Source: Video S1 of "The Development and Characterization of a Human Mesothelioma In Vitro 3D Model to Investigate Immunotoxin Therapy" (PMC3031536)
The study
The authors grow human mesothelioma cells as 3D spheroids and as flat monolayers, and study how the 3D setting affects SS1P, an immunotoxin made of the Fv part of an anti-mesothelin antibody fused to a fragment of Pseudomonas exotoxin A. Mesothelin is a protein on the surface of these tumour cells.

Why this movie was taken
To follow labelled SS1P in a spheroid over time. The spheroid is of the NCI-H226 line, seeded from 10,000 cells; such spheroids are disks about 700 µm across and 150 µm thick. It was incubated with 10 µg/mL SS1P labelled with Alexa Fluor 488 (green: where the labelled immunotoxin is; the cells themselves are not labelled). Single panel, green channel only; a companion movie overlays bright field. Confocal optical section 15 µm thick, apparently a cross section near the middle of the spheroid, imaged every 15 min for 16 h. No clock or scale bar is visible in the two frames supplied.

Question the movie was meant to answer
Where is the labelled immunotoxin in the spheroid section, and how do its distribution and intensity change, if at all, over time?

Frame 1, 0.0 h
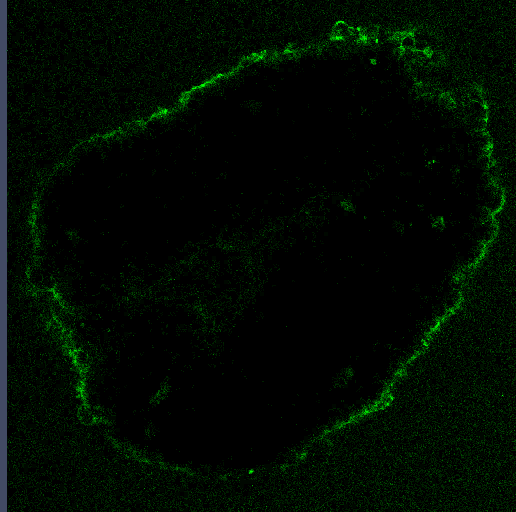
The mesothelioma cells of this spheroid form a compact, vessel-free disk, so SS1P can reach inner cells only by diffusing from the medium through narrow intercellular gaps. From other work, SS1P binds mesothelin at the cell surface and is endocytosed; its toxin fragment then reaches the cytosol and inactivates elongation factor 2, halting protein synthesis and eventually killing the cell (PMC4208831, PMC7408136). Cells the drug never reaches should be spared, so the experiment asks how far it penetrates. Cell junctions, matrix and capture by mesothelin on outer cells could all slow it. Shed mesothelin could act as a decoy, although a model of SS1P in tumours predicts that it can also carry drug past the outer cells (PMC4208831).

At this first time point, the outermost cells have already captured SS1P. The labelled immunotoxin forms a thin, uneven rim above the dim haze of free drug in the medium, and rings outline some rounded peripheral cells, as expected for surface binding. The rim dips into a recess at one place. The companion bright-field view shows cells spanning that dip, so it is probably a notch beneath or above an overhanging lobe, not a gap through the whole disk. Most of the interior is darker than the medium, so little drug is detectable there, although scattering by overlying tissue may dim it. Some isolated interior patches coincide with dense, dark bodies in bright field, so they are probably dead cells or debris that take up dye or autofluoresce. The other patches and the faint central haze could be early entry through local gaps.

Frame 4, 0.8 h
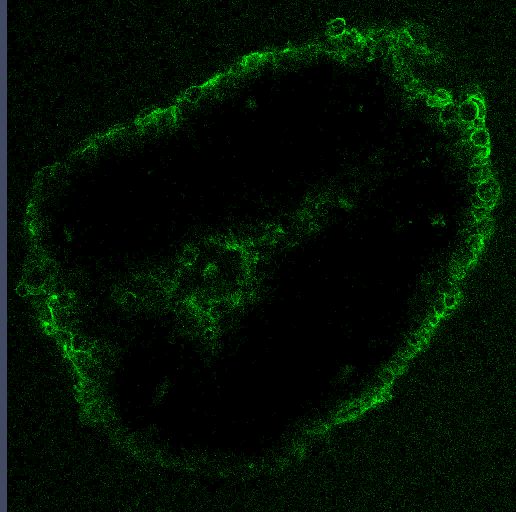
SS1P is accumulating on the outer cells and has begun to reach a second layer in places. The thin rim has broadened into a band about one to two cells deep, where closed rings now outline individual cells. Their dark interiors suggest the drug is still mostly bound at the surface, with little visible uptake. Rings brighter than the medium fit capture by mesothelin, which would also slow the drug's advance inward.

The central haze has meanwhile strengthened steadily into an irregular patch with an elongated arm and some cell-like outlines, so it is not simply autofluorescence. A dark zone still separates much of it from the rim, so the drug probably did not cross the tissue in this plane. It more likely entered from a face of the thin disk, through looser tissue or a hollow; a shift in focus could add to the change. The isolated interior patches have not grown, which favours autofluorescence or already-stained dead cells over continuing entry there.

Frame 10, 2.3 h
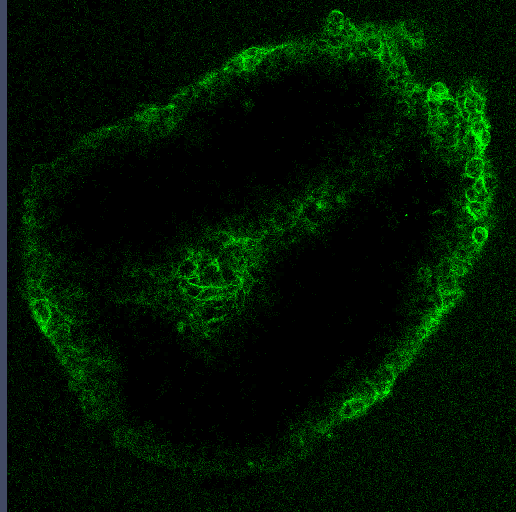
SS1P keeps loading the cells it can reach but advances unevenly. The deepest new labelling lies beneath the recess in the margin, where a single outlined cell has become a labelled cluster several cells deep. Looser contacts beneath the overhanging lobe may let drug in there. On the neighbouring flanks the second cell layer has roughly doubled its label, but the band has gained only about a cell in depth or less, as expected if tight tissue and mesothelin capture hold SS1P back. Most labelled cells still have dark interiors, so surface binding dominates and uptake is not resolved.

In the centre, the dark hollow has gradually filled with a mesh of rounded and elongated cell outlines, and the label there has about doubled. Drug is probably binding newly reached surfaces, though cells moving into the section or a focal shift could contribute, since rim cells also shift position. A faint haze now links the central arm toward the recess, so in-plane entry becomes plausible alongside entry from a disk face. Several isolated interior patches have faded, which argues against drug accumulating there. One that coincides with a dense dark body in bright field persists at the tip of the central arm.

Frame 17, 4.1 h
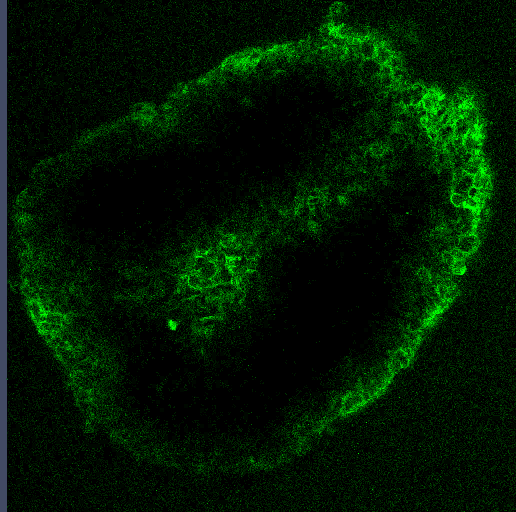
SS1P is still spreading inward mainly beneath the recess, where label in the inner tissue has more than doubled, while the tissue on either side of the central link stays almost unlabelled. The labelled cluster has brightened and merged with the neighbouring rim as rounded cells fill the cleft between them. On the other side of the recess, the projecting lobe has lost nearly half its label and is fading toward the level of the medium. The companion bright-field view still shows its cells, so the lobe is probably leaving the section; part of the recess's apparent narrowing is therefore a changing cut. The rim just beyond the cluster has gone from nearly single file to two or more cells deep. Outlined cells change position along it, so cell rearrangement probably adds to the drug's own advance.

The haze between recess and centre has gradually strengthened, and a few cell outlines now appear within it. This supports a looser in-plane path, though supply from a disk face remains possible. The central mesh has rearranged and brightened by only about a sixth, so binding there may be limited by slow supply.

Beside the mesh, one small body has brightened and looks filled rather than ringed. It may be a dying, leaky cell or debris; toxin killing cannot be inferred. Most other labelled cells still show outlines, so surface binding still dominates.

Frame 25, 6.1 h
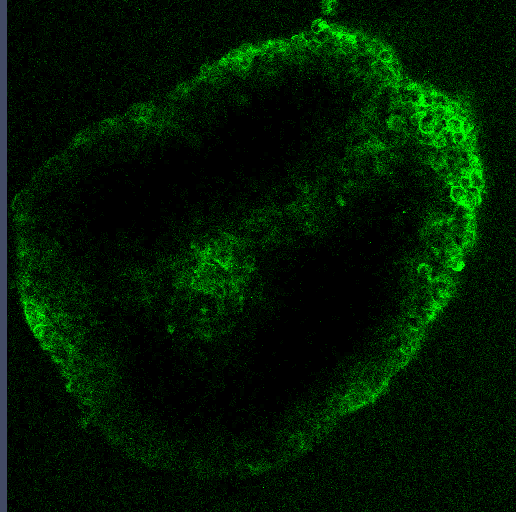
The outer cells keep binding SS1P while rearranging, and the drug gains only a cell or so in depth. At the recess, the labelled margin has become nearly smooth for two reasons: rounded cells have packed into the cleft beside it, and the projecting lobe has lost its label almost to the level of the medium. The companion bright-field view still shows that lobe and other cells beyond the labelled margin. They probably lie outside this section, so the smooth outline does not show that an entry route has closed. Just beneath the packed cells, and farther along that flank, separate cells on the inner side of the rim have become outlined, and label in the tissue beneath the recess has risen by about a third, from slow diffusion, inward cell movement or both. Most labelled cells still have dark interiors, so uptake remains unresolved.

The central mesh has not expanded. Its sharp outlines have softened into a diffuse patch and its label has dipped by about a tenth, while the link to the recess has blurred and lost about a quarter. Supply may be falling behind uptake or loss of bound drug, but a local focal change could do the same. The small filled body held steady, then faded late, so it probably left the section, lost its label or bleached. The dark tissue flanking the link remains nearly unlabelled, so SS1P penetration is still strongly restricted after six hours.

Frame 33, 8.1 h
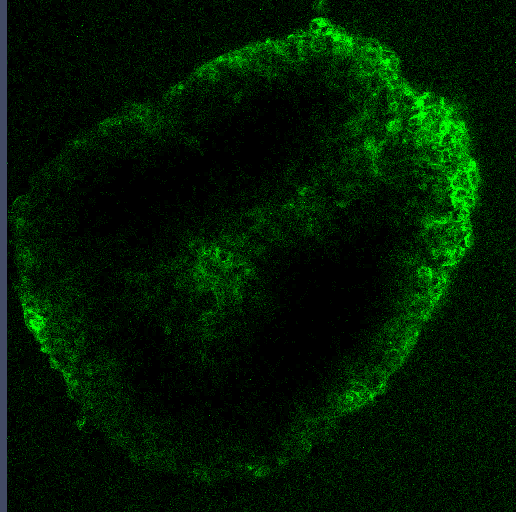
The outer cells on the recess flank are packing together while still holding most of the visible SS1P. Rounded cells with separate outlines have gradually become a tighter mesh. Their interiors look less uniformly dark, which could mean some endocytosis, but overlapping membranes within the thick section could look the same. On the opposite margin, one ringed cell became compact and filled within the last hour. This could be uptake, leakiness or a different cut through it; nothing here shows toxin killing.

Farther along the recess flank, a faint arc on the inner side of the rim has sharpened into a labelled seam pointing inward, probably SS1P lining a contact between cells. Beneath the recess, inner cells and the tissue around them have brightened by about a sixth to a third, so drug is still accumulating there although the labelled front has barely advanced.

The central patch has lost about a quarter of its label, and the small bodies near it and the link have faded. Slow supply, drug loss or breakdown, bleaching or a local focal shift could explain this; continued rim brightness argues against uniform bleaching alone. The dark flanking tissue remains largely unreached.

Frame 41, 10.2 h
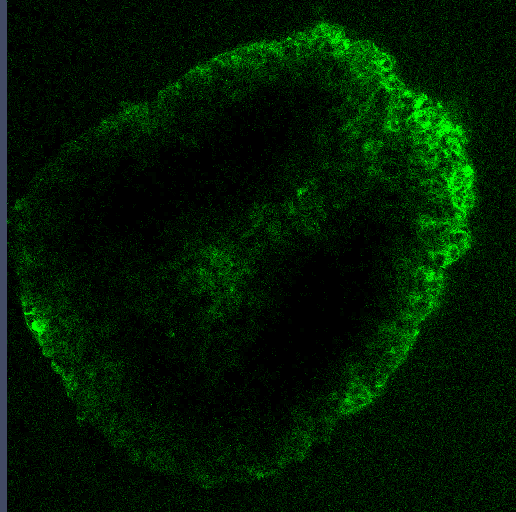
SS1P distribution has nearly reached a standstill: the outer cells keep their label, but the drug gains no clear depth and some inner label is fading. Beneath the former recess, label just inside the rim has held, but the deeper inner clusters have dimmed by about a fifth, leaving faint, elongated streaks running inward from the rim, perhaps drug along contacts between stretched cells. The central patch is also weaker by about a quarter and more diffuse. Supply through the outer layers may no longer replace drug that is internalised, degraded or released, though bleaching or a focal shift could contribute. The companion bright-field view shows the interior transmitting almost as much light as two hours ago, so denser tissue alone would not readily explain the loss.

The rim cells still rearrange slowly. On the recess flank, the inward-pointing seam has blurred, while a neighbouring cell has become a clear ring beside a small new indentation. Such rings show that surface label persists after ten hours. On the opposite margin, the cell that had already filled stays compact and bright, beside a newly sharp contact line. One small body along the central link has brightened slightly, but the flanking tissue remains largely unlabelled.

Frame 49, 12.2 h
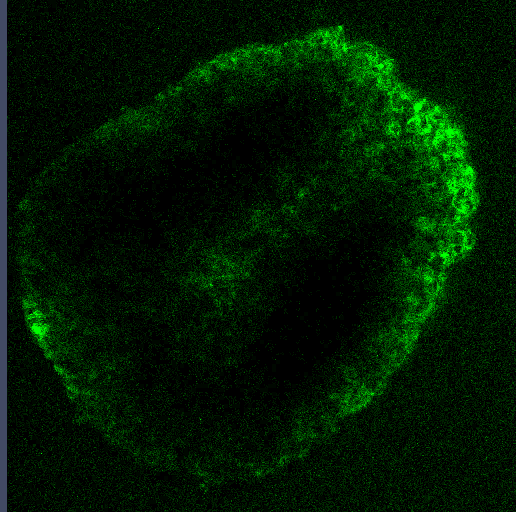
SS1P remains essentially stalled in the outer cells, and only the most remote label is still draining. The recess flank still holds the strongest signal, as a mesh of cell outlines a few cells deep with no new layer beneath it. Just inside, the clusters and inward streaks have lost their distinct shapes and blended into haze, but the overall label in this tissue is unchanged. Supply there is therefore about keeping pace with loss, and the streaks did not grow into a delivery route. In contrast, the central patch and the link have each lost a further tenth to a fifth, and the small body along the link has dimmed.

Loss far from the rim while nearer tissue holds fits poor resupply at depth: outer mesothelin probably captures incoming drug, while bound drug in the centre is internalised, degraded or released. Bleaching could be offset near the rim by fresh binding, so it is not excluded.

The ringed cell by the small indentation has a less regular outline, probably through rearrangement or a different cut. On the opposite margin the compact, filled cell persists, so its label is stable, though uptake is unproven. The margin remains intact, with no clear cell loss or killing.

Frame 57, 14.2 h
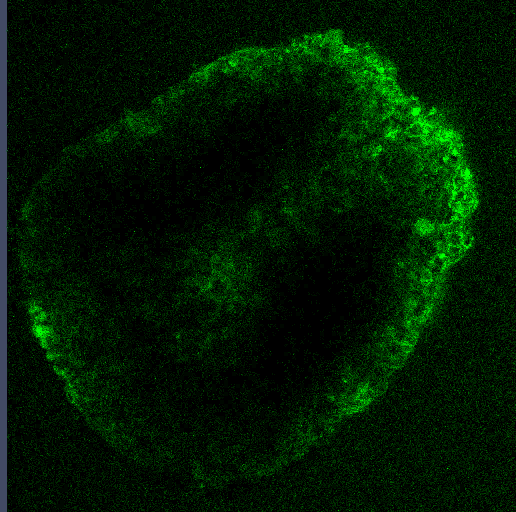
SS1P is still held mainly by the outer cells and reaches no new layer, but the tissue beneath the former recess has gained slightly. There, inner label has risen by roughly a tenth to a sixth and two small compact bodies stand out, so some drug still reaches these cells, by slow diffusion, inward cell movement or a changing cut. Along the recess flank, the coarse, bright mesh has become finer and about a tenth dimmer, so binding there may no longer fully offset internalisation and loss, though cell rearrangement or a focal shift could do the same. Farther along, several rim cells show clear rings around dark interiors, so much of the visible drug is still at cell surfaces.

On the inner side of this rim, one diffuse cell or small cluster has gradually become compact and filled. This could be uptake, leakiness or a cell rounding up into the section; it is not proof of toxin killing. The compact cell on the opposite margin persists.

The small body along the central link brightened briefly, then faded within an hour, more like debris or a cell passing through focus than drug delivery. The central patch is largely unchanged, so its earlier loss has slowed, and the flanking tissue remains nearly unlabelled.

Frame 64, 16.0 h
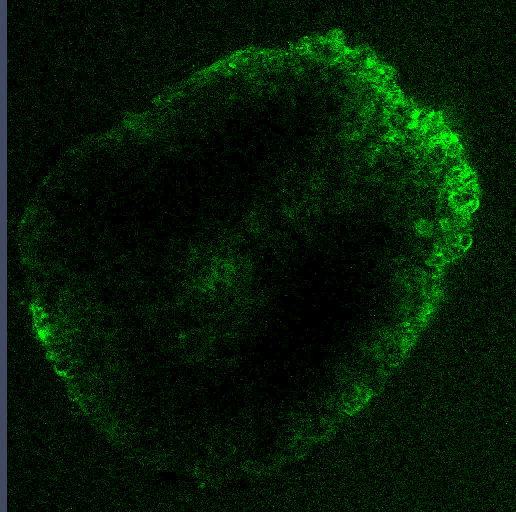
After sixteen hours SS1P is still held mainly by the outer few cell layers, and the slight gain beneath them has reversed. On the recess flank, the fine mesh has resolved into larger, clearer outlines, with one margin cell becoming a clear closed ring that persists. The overall label there is steady, so surface drug remains strong and the outlines more likely reflect rearrangement or a different cut than fresh binding.

Just inside, the compact, filled cell has dimmed by about a third while keeping its shape, so its label was not stably retained. Degradation, leakage, bleaching or movement out of the section are all possible. Beneath the former recess, label just inside the rim ends where it began, but the deeper clusters and the central link have lost about a quarter. The medium has not dimmed and is about a third brighter than at the start, so neither an exhausted bath nor a failing light source explains this; poor resupply at depth fits. The companion bright-field view adds a second contributor: the spheroid's outline has shrunk by about 4% since 8 h and its interior transmits a tenth less light, so compacting tissue may also dim inner label.

On the opposite margin, another cell outline has appeared beyond the persistent bright cell. The centre keeps only a weak patch, and the margin remains intact. Poor penetration could spare inner cells, but this movie does not measure killing.

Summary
The spheroid has no vessels, so SS1P must diffuse between cells from the medium. Mesothelin capture, tight contacts and matrix could all slow it. At 0 h the outermost cells already carry a thin, uneven rim of drug. By 0.8 h rings outline cells one to two deep, and by 2.3 h labelled cells beneath a marginal recess and a central mesh of outlines show faster, local entry. The central mesh is brightest near 4 h, then blurs and fades to less than half by 16 h. From about 2 to 6 h the recess smooths as cells pack a cleft and a projecting lobe fades from the section, and the rim there becomes a bright mesh several cells deep. Tissue beneath it keeps gaining label until about 8 h. From about 10 to 16 h the front stalls while rim cells rearrange and keep ringed surface label; label beneath the recess holds, rises slightly near 14 h, then falls in its deeper part. The medium grows about a third brighter, so slow transport or capture explains the stall better than an exhausted bath. Killing was not measured.

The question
The movie answers partly. Labelled SS1P sits mainly in the outer cells: a thin rim at 0 h, a deeper and brighter but uneven band by 2.3–8.1 h, then little further advance through 16.0 h. The centre brightens about fivefold in the first 0.8 h, peaks near 4.1 h, falls by nearly half by 10.2 h and then declines slowly. Faint haze reaches other inner tissue, but large regions beside the central link stay darker than the medium, although they brighten very slowly. Restricted, uneven penetration is therefore clear in this section. Actual drug concentration is not: scattering, bleaching, focal shifts and cell movement affect brightness, one plane cannot show entry from the disk faces, and fluorescence does not prove intact toxin.

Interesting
1. The centre labels early, then fades (from about 4 h). A hollow or loose channel may admit drug before resupply drops. Bright-field transmission barely changes while the centre loses nearly half its label, so denser tissue alone is an unlikely cause before 10 h. I am confident in the pattern, but not in its cause. Z-stacks with an inert dextran, plus a bleaching control, would test this.

2. The recess is where label goes deepest, yet bright field shows cells spanning it throughout, and the lobe whose label vanishes by about 6 h is still there. The recess is thus probably a notch in this section under or above an overhang, and its smoothing is partly a changing cut. Whether looser contacts there speed entry is a guess. Z-stacks with a membrane marker would show its shape, and loosening junctions elsewhere should then speed entry.

3. Rim cells differ: most keep rings around dark interiors to 16.0 h, while a few become compact and filled, including one on the opposite margin by 8 h that persists and one inside the recess flank near 14 h that later dims. Uneven uptake, leaky dying cells or different cuts are possible, and my confidence is low. A viability dye, endosome markers and a non-binding labelled control would distinguish them, and mesothelin staining would show whether its level varies.

